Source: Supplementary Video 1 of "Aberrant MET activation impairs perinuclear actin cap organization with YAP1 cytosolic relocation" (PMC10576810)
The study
The authors ask how the receptor tyrosine kinase MET affects actin organization, nuclear shape and cell movement. They use LoVo, a human colorectal cancer cell line that naturally carries an uncleaved MET receptor that is active without its ligand (called MET+), and compare it with MET knock-out cells and other lines.

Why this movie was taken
Actin had been examined in fixed, phalloidin-stained cells, where fixation can cause artefacts, so the authors also filmed it in living cells. These are MET+ LoVo cells stably expressing mCherry-LifeAct, a peptide that labels actin filaments. Single panel, confocal microscope, 60x oil objective. The colours are a virtual look-up table applied to the one mCherry signal: dark red is low, and the lookup table highlights areas of intense signal (yellow to white in the frames). There is no nuclear marker. Images every 20 min for 16 h, according to the video description (the methods say every 10 min for time-lapses). No clock or scale bar is visible in the frames provided; whether each frame is one plane or a projection is not stated.

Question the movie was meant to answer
How is actin distributed in living MET+ cells, and does this distribution change over time?

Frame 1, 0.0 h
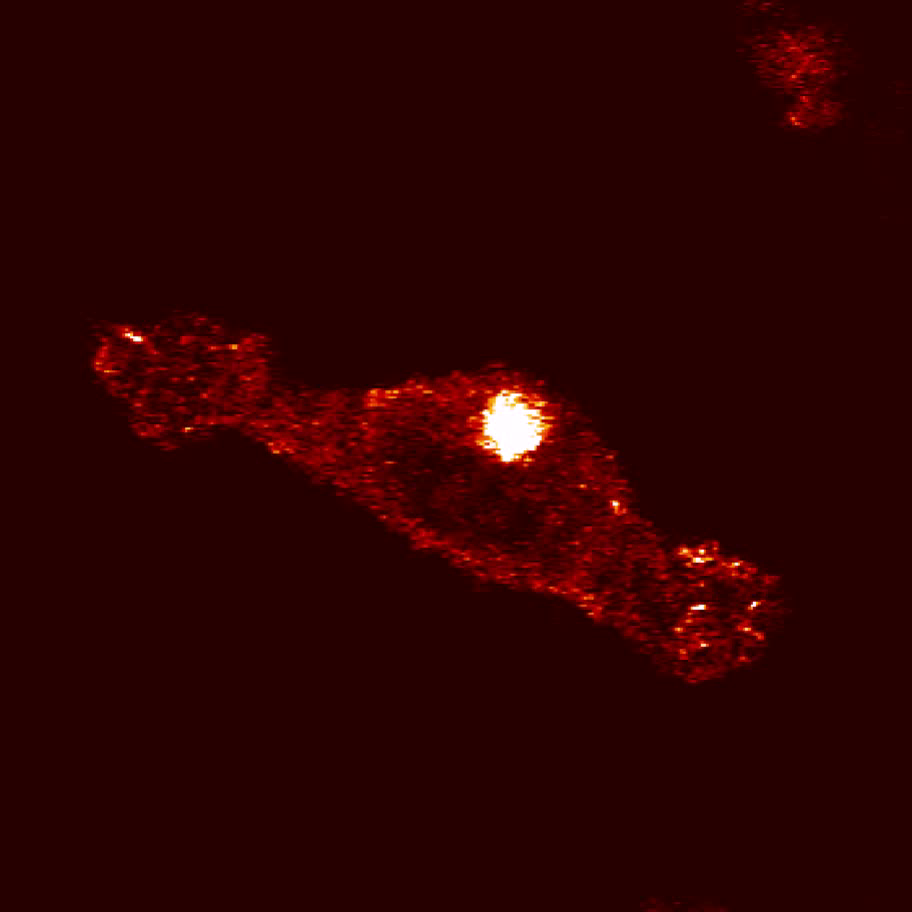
The cell in view is a LoVo colorectal cancer cell whose uncleaved MET receptor signals without ligand. In other cells, active MET works through Rac, Cdc42, Rho and their effectors to decide where actin filaments are nucleated, branched, bundled and pulled on by myosin. Epithelial cells normally keep most of that actin in a thin cortex, at adhesions and in protrusions. The experiment asks whether living MET+ cells arrange it differently, and whether that arrangement lasts.

At the start the cell is stretched between two broadened ends joined to a thicker body, a bipolar form that suggests both ends are attached. mCherry-LifeAct outlines a modest cortex and small puncta, most numerous at one end, probably sites of adhesion or local filament assembly. No thick stress fibres cross the body. Instead, the strongest signal is a single compact mass off-centre in the body, beside a dim oval area that is probably the nucleus, though no marker confirms this.

The simplest reading is that filamentous actin is concentrated in one juxtanuclear store. The display is saturated there, hiding its internal structure, and aggregated reporter or mCherry held in lysosomes could look similar. How the mass moves, divides or disperses should help separate these possibilities.

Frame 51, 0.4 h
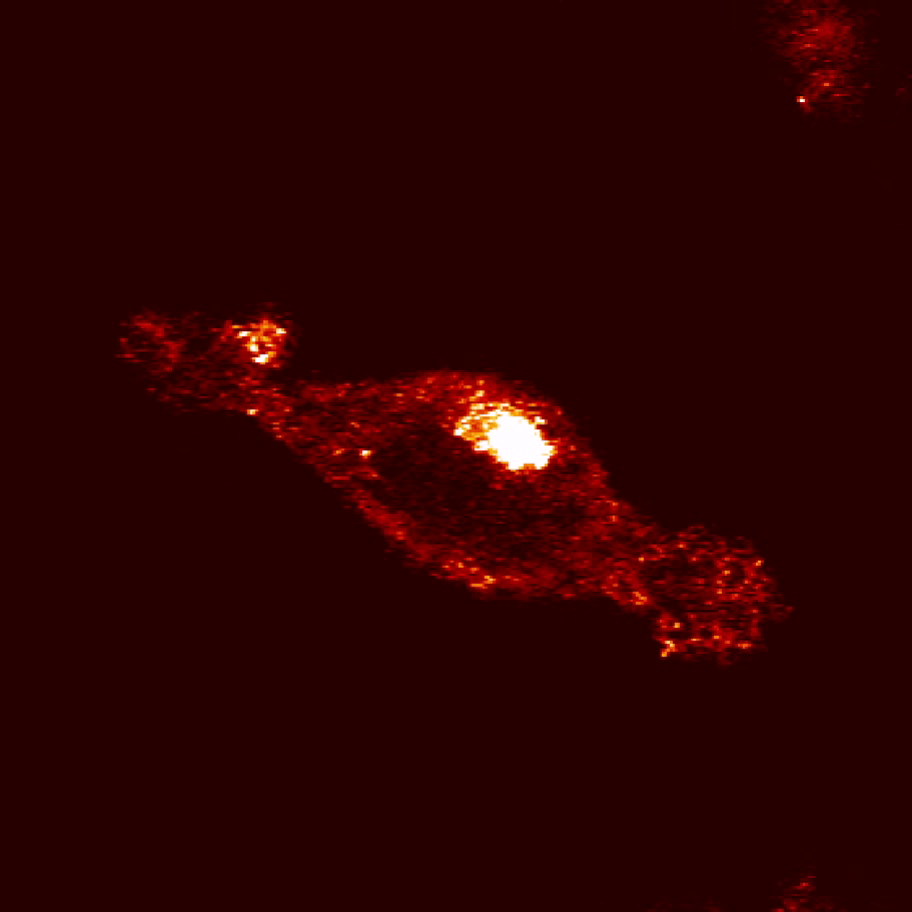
The cell is remodelling its peripheral actin within one sampling step, while the juxtanuclear store persists but changes shape. The compact mass has lengthened along the edge of the dim oval and gained a granular shoulder of separate LifeAct puncta. This argues against a rigid inclusion and suggests a store made partly of many small units, perhaps actin around clustered endosomes. Clustered lysosomes holding mCherry could still look the same. Because filaments in most cells turn over in seconds to minutes, an actin store would need continual renewal or stabilisation to last this long.

At the end that had fewer puncta, the outer margin has drawn in and a small knob rich in LifeAct has appeared, probably a ruffle or a retracting, contractile edge. The puncta at the opposite end have dimmed and rearranged, as expected of short-lived actin sites. The body is rounder and its connections to both ends narrower, so cortical tension may be pulling cytoplasm inward, although a focus shift could contribute.

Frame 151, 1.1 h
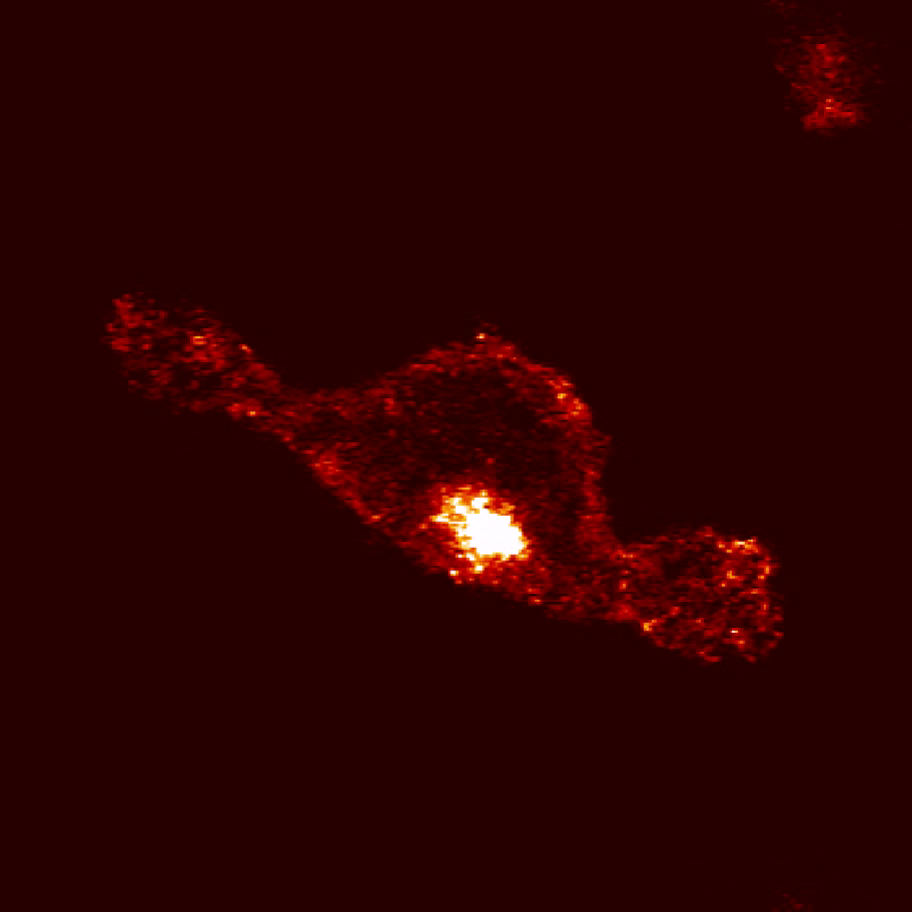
The cell has reorganised its interior while keeping both ends in place: the LifeAct store and the presumed nucleus have swapped sides of the body. Most of this happened within one sampling step. By 0.7 h the store lay against the opposite flank, then it stayed there. It travelled as one cluster, so wholesale disassembly and rebuilding elsewhere is less likely, though the path was not sampled. The body's bulge switched flanks along with the dim oval, as expected if a bulky nucleus pushes the cortex outward.

Store and nucleus may be turning as a unit, since in other cells dynein and microtubules rotate the nucleus and hold endosomes near the centrosome. The body rolling between its anchored ends would look similar. The store's frayed, granular margin still fits clustered vesicles, whether actin-coated or lysosomal.

The end carrying the knob re-spread by 0.7 h, then narrowed again, so the knob was more likely a passing ruffle than lasting retraction.

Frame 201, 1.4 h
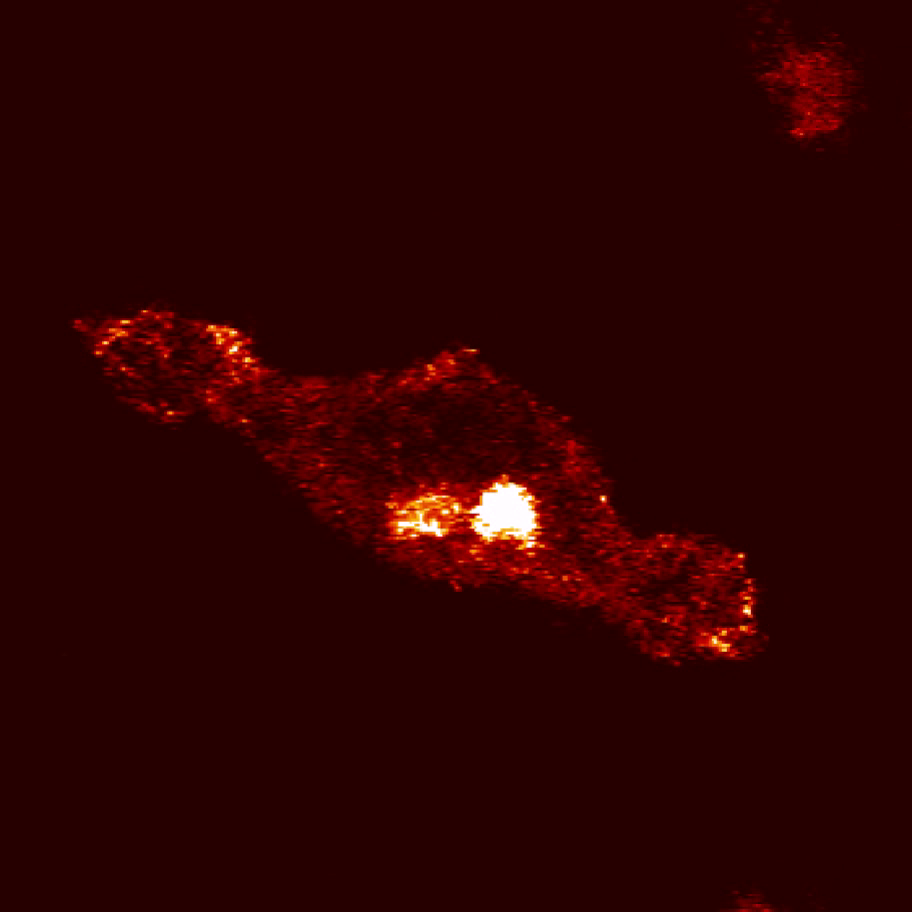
The juxtanuclear store has come apart into two units, showing that it can be partitioned. One remains dense and saturated and is now rounder. The other, farther along the nuclear side of the body, is dimmer, a mesh of LifeAct granules and short strands with darker gaps. It lies on the side where the granular shoulder was, so the shoulder probably separated and spread, though new assembly or material entering the focal plane could look similar. Opposing microtubule motors could pull a vesicle cluster apart this way, as could local loosening of an actin meshwork. The split weakens the idea of one solid aggregate, but still does not separate actin-coated endosomes from mCherry-loaded lysosomes.

Both ends stay extended while their actin shifts outward: puncta once scattered through each end now gather along its margin, suggesting renewed edge assembly, probably ruffling. The body's bulge has flattened and its cortex there is fainter, consistent with the nucleus pressing less on that flank or with a slight focus change.

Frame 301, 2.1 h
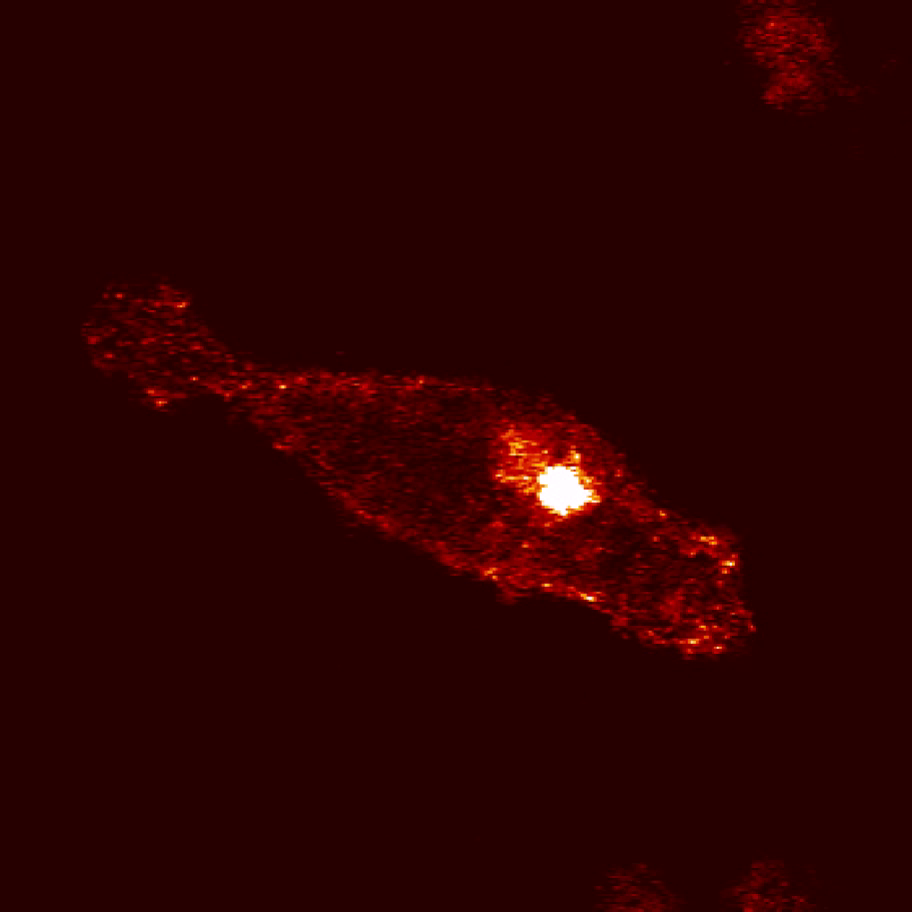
The store and presumed nucleus have swapped sides again, returning the store to the flank it occupied before its first crossing. The crossing was complete by 1.8 h and the store then stayed there, so the movement is episodic and reversible. The dense and granular units crossed together, which implies they are linked, and each kept its position relative to the cell's two ends. A rigid in-plane turn around the nucleus should have reversed that order, so a roll about the long axis, or passage over or under the nucleus, now fits better than the nuclear rotation I favoured at 1.1 h.

The split has not widened: the granular unit now abuts the dense core and is dimmer and more diffuse, through dispersal or a focus change.

By 2.1 h the body has become spindle-shaped and merged broadly with the nearer end, while a narrow neck links it to the other, dimmer end. Cytoplasm is probably shifting toward the broad end, where LifeAct puncta persist, but both ends remain extended, so the cell has not clearly chosen a direction.

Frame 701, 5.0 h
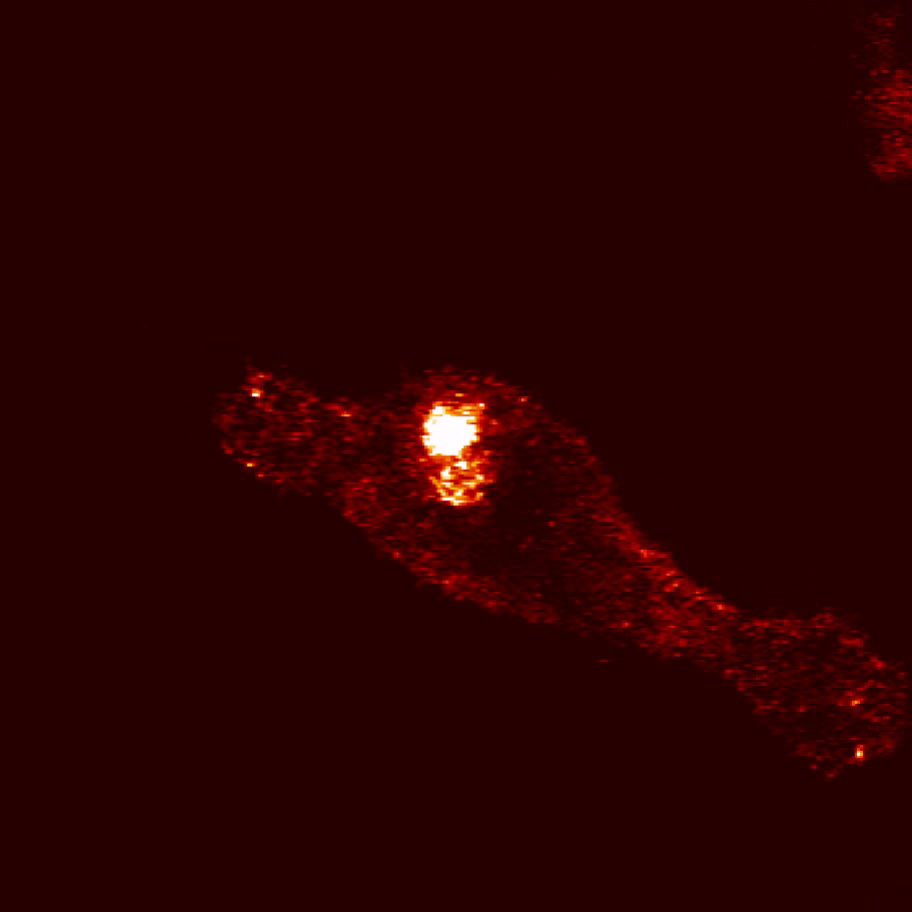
The cell has shifted its bulk toward the other end and reversed its internal order: the LifeAct store, once on the broad-end side of the presumed nucleus, now lies between it and the formerly narrow-necked end. By 3.4 h the body and store had moved toward that end, drawing out the opposite connection, so the cytoplasmic shift I inferred at 2.1 h did not last. Both ends stay extended, and neighbouring cells show a similar displacement, so this is internal reorganisation with probable stage drift, not clear migration.

The store changed flanks by 3.4 h and returned by 4.7 h. Its dense and granular units stayed adjacent, but the pair turned crosswise on the return, so a simple rigid roll is not enough and the units must also shift against each other. A companion brightfield view of the same cell shows a round body, probably attached debris or a protrusion, that stays beside the core and changes flanks with it. The cell surface therefore seems to travel with the store, which favours rolling of the body or a cortical link over transport inside a still cell. The granular unit is again a sharp mesh with dark gaps, fitting clustered vesicles, actin-coated or lysosomal. Peripheral puncta come and go while this store persists.

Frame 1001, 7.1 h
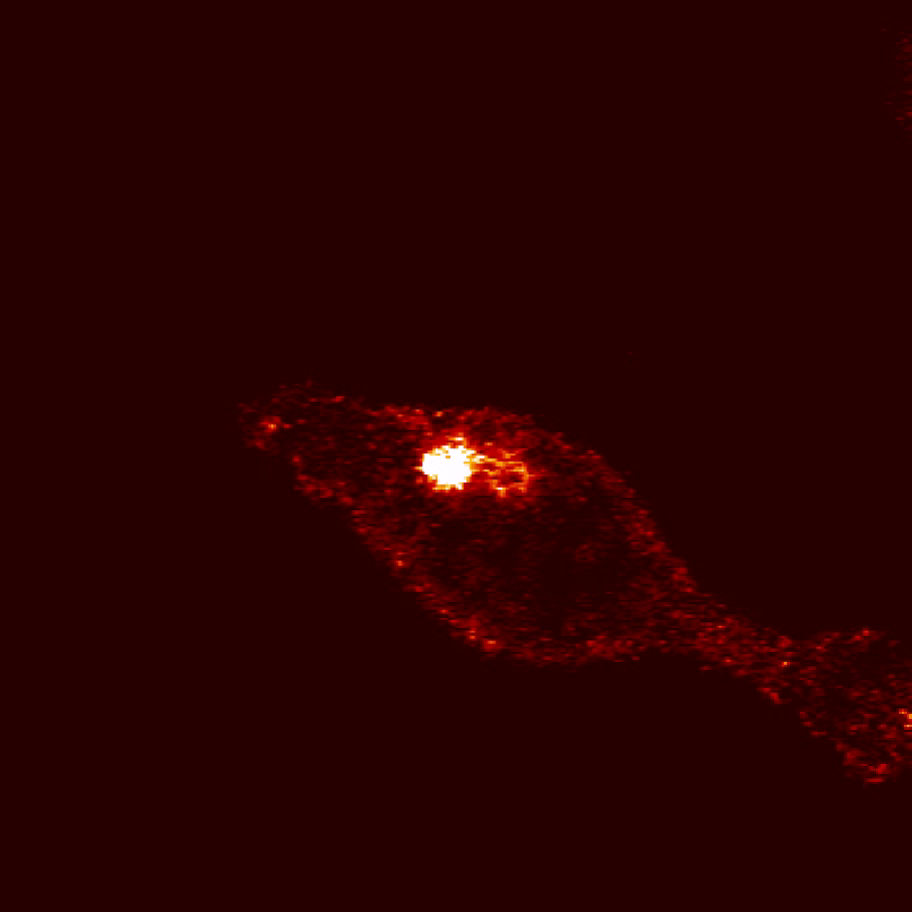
The cell keeps its internal order while the LifeAct store continues to shift between flanks: the store stays between the presumed nucleus and the nearer end throughout. It reached the opposite flank by 5.7 h and was back by 6.4 h. The granular unit was indistinct at 5.7 h, probably overlapping the core or out of focus, then reappeared still beside it. By 7.1 h it had swung from lying crosswise to running along the nuclear edge while the core hardly moved, so the granular unit pivots on a loose tether, perhaps by microtubule motors near the centrosome.

The granular unit is now dimmer, with LifeAct strands looping around dark gaps. If those gaps are vesicle interiors, signal on their rims would slightly favour actin coats over mCherry-filled lysosomes; spaces between lysosomes remain possible.

The body has rounded around the nucleus, with a narrower neck to the far end, while the nearer end has shortened and merged with the body. Partial retraction is likely, without clear migration. LifeAct is fading: the saturated core covers about half its starting area and the periphery has weakened clearly, so the uneven distribution has lasted seven hours at a falling signal.

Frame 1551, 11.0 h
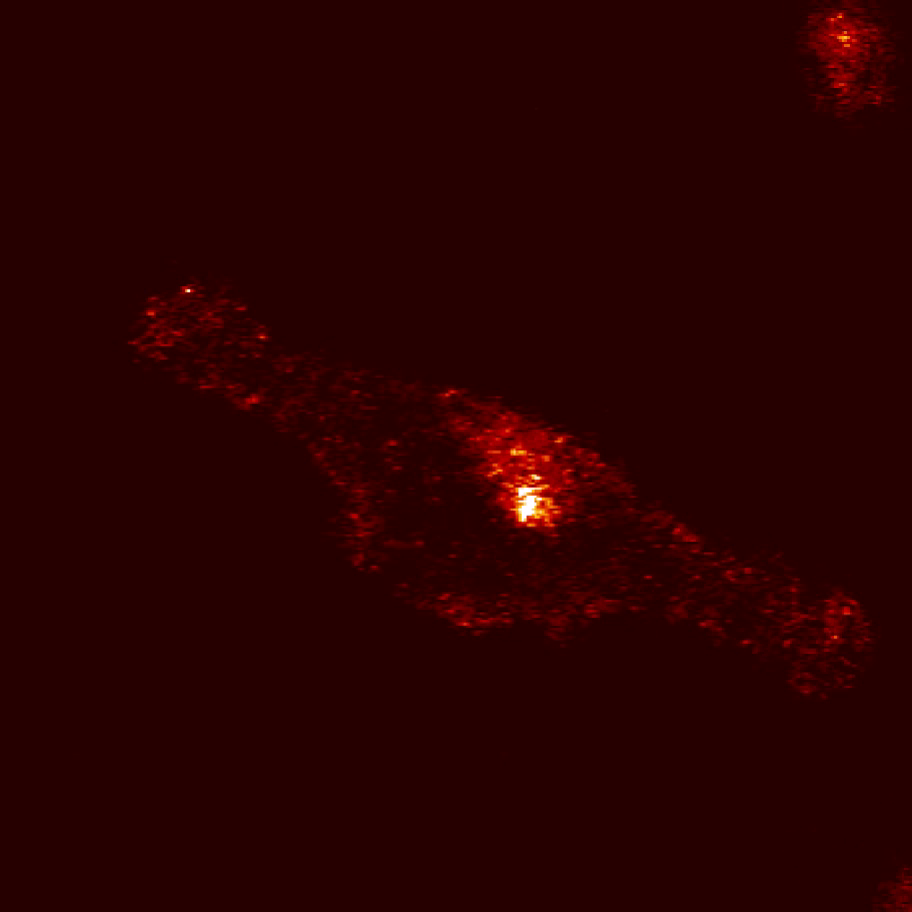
The cell keeps its juxtanuclear LifeAct store but carries it from flank to flank, and the core in view shrinks. The store moved to the opposite flank between 7.8 and 8.5 h, was back by 8.9 h, then swept across again along the near-end side of the presumed nucleus from 9.2 to 10.7 h. Between 10.7 and 11.0 h it crossed once more and now lies on the nucleus's far-end side. The granular unit repeatedly swung around the core, so the pair is flexibly tethered and does not turn rigidly with the nucleus.

By 11.0 h the saturated core is about a quarter of its area at 7.1 h and grades into a granular haze. Part of this is a lasting loss, but part is probably focus: the core also dimmed at 8.9 h and recovered by 9.2 h, and in the companion brightfield view the round body beside it looks bright and blurred at 8.9, 10.7 and 11.0 h. The store probably leaves the imaged plane as it passes over the cell, as expected if the body rolls, so real unpacking of the core is not established.

The nearer end has re-extended on a narrower connection, so the retraction I inferred at 7.1 h was temporary. Peripheral LifeAct is weaker still; neighbours shifted too, suggesting drift.

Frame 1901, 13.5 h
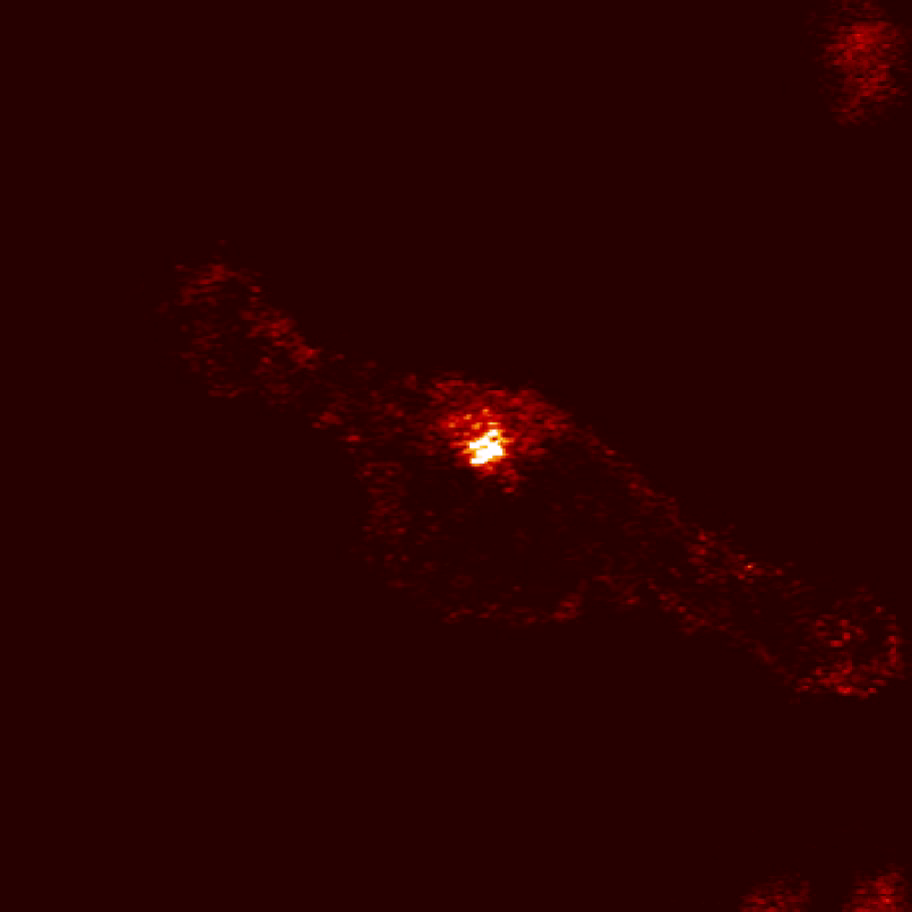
The cell moves its LifeAct store across the presumed nucleus again and then brings it straight back. The saturated core enlarged from 11.4 to 12.1 h, so its small size at 11.0 h was at least partly a focus effect. From 11.4 to 12.4 h the store passed along the nucleus's far-end side to the opposite flank, and at 12.8 h it was still there, nearer the other end. At 13.2 h it was caught on the way back, in the middle of the body, its core dim and its granular unit already toward the original flank, which it regained by 13.5 h. In the companion brightfield view the core then lies against the nucleolus, with the attached round body blurred over the cell, so the store probably went over the face of the nucleus and did not complete a circuit around its rim.

The dim oval switched flanks in the opposite sense, so nucleus and store trade places. The body rolling between its anchored ends would explain both this and the dimming in mid-passage; dynein pulling on a centrosome-linked cluster remains possible. The granular unit stayed beside the core, ending as a diffuse haze on its cortical side, again consistent with tethered vesicles.

The body slimmed at 12.3 h and rounded again, while both ends stayed extended with weak peripheral LifeAct. The uneven distribution therefore persists at 13.5 h even as its position changes.

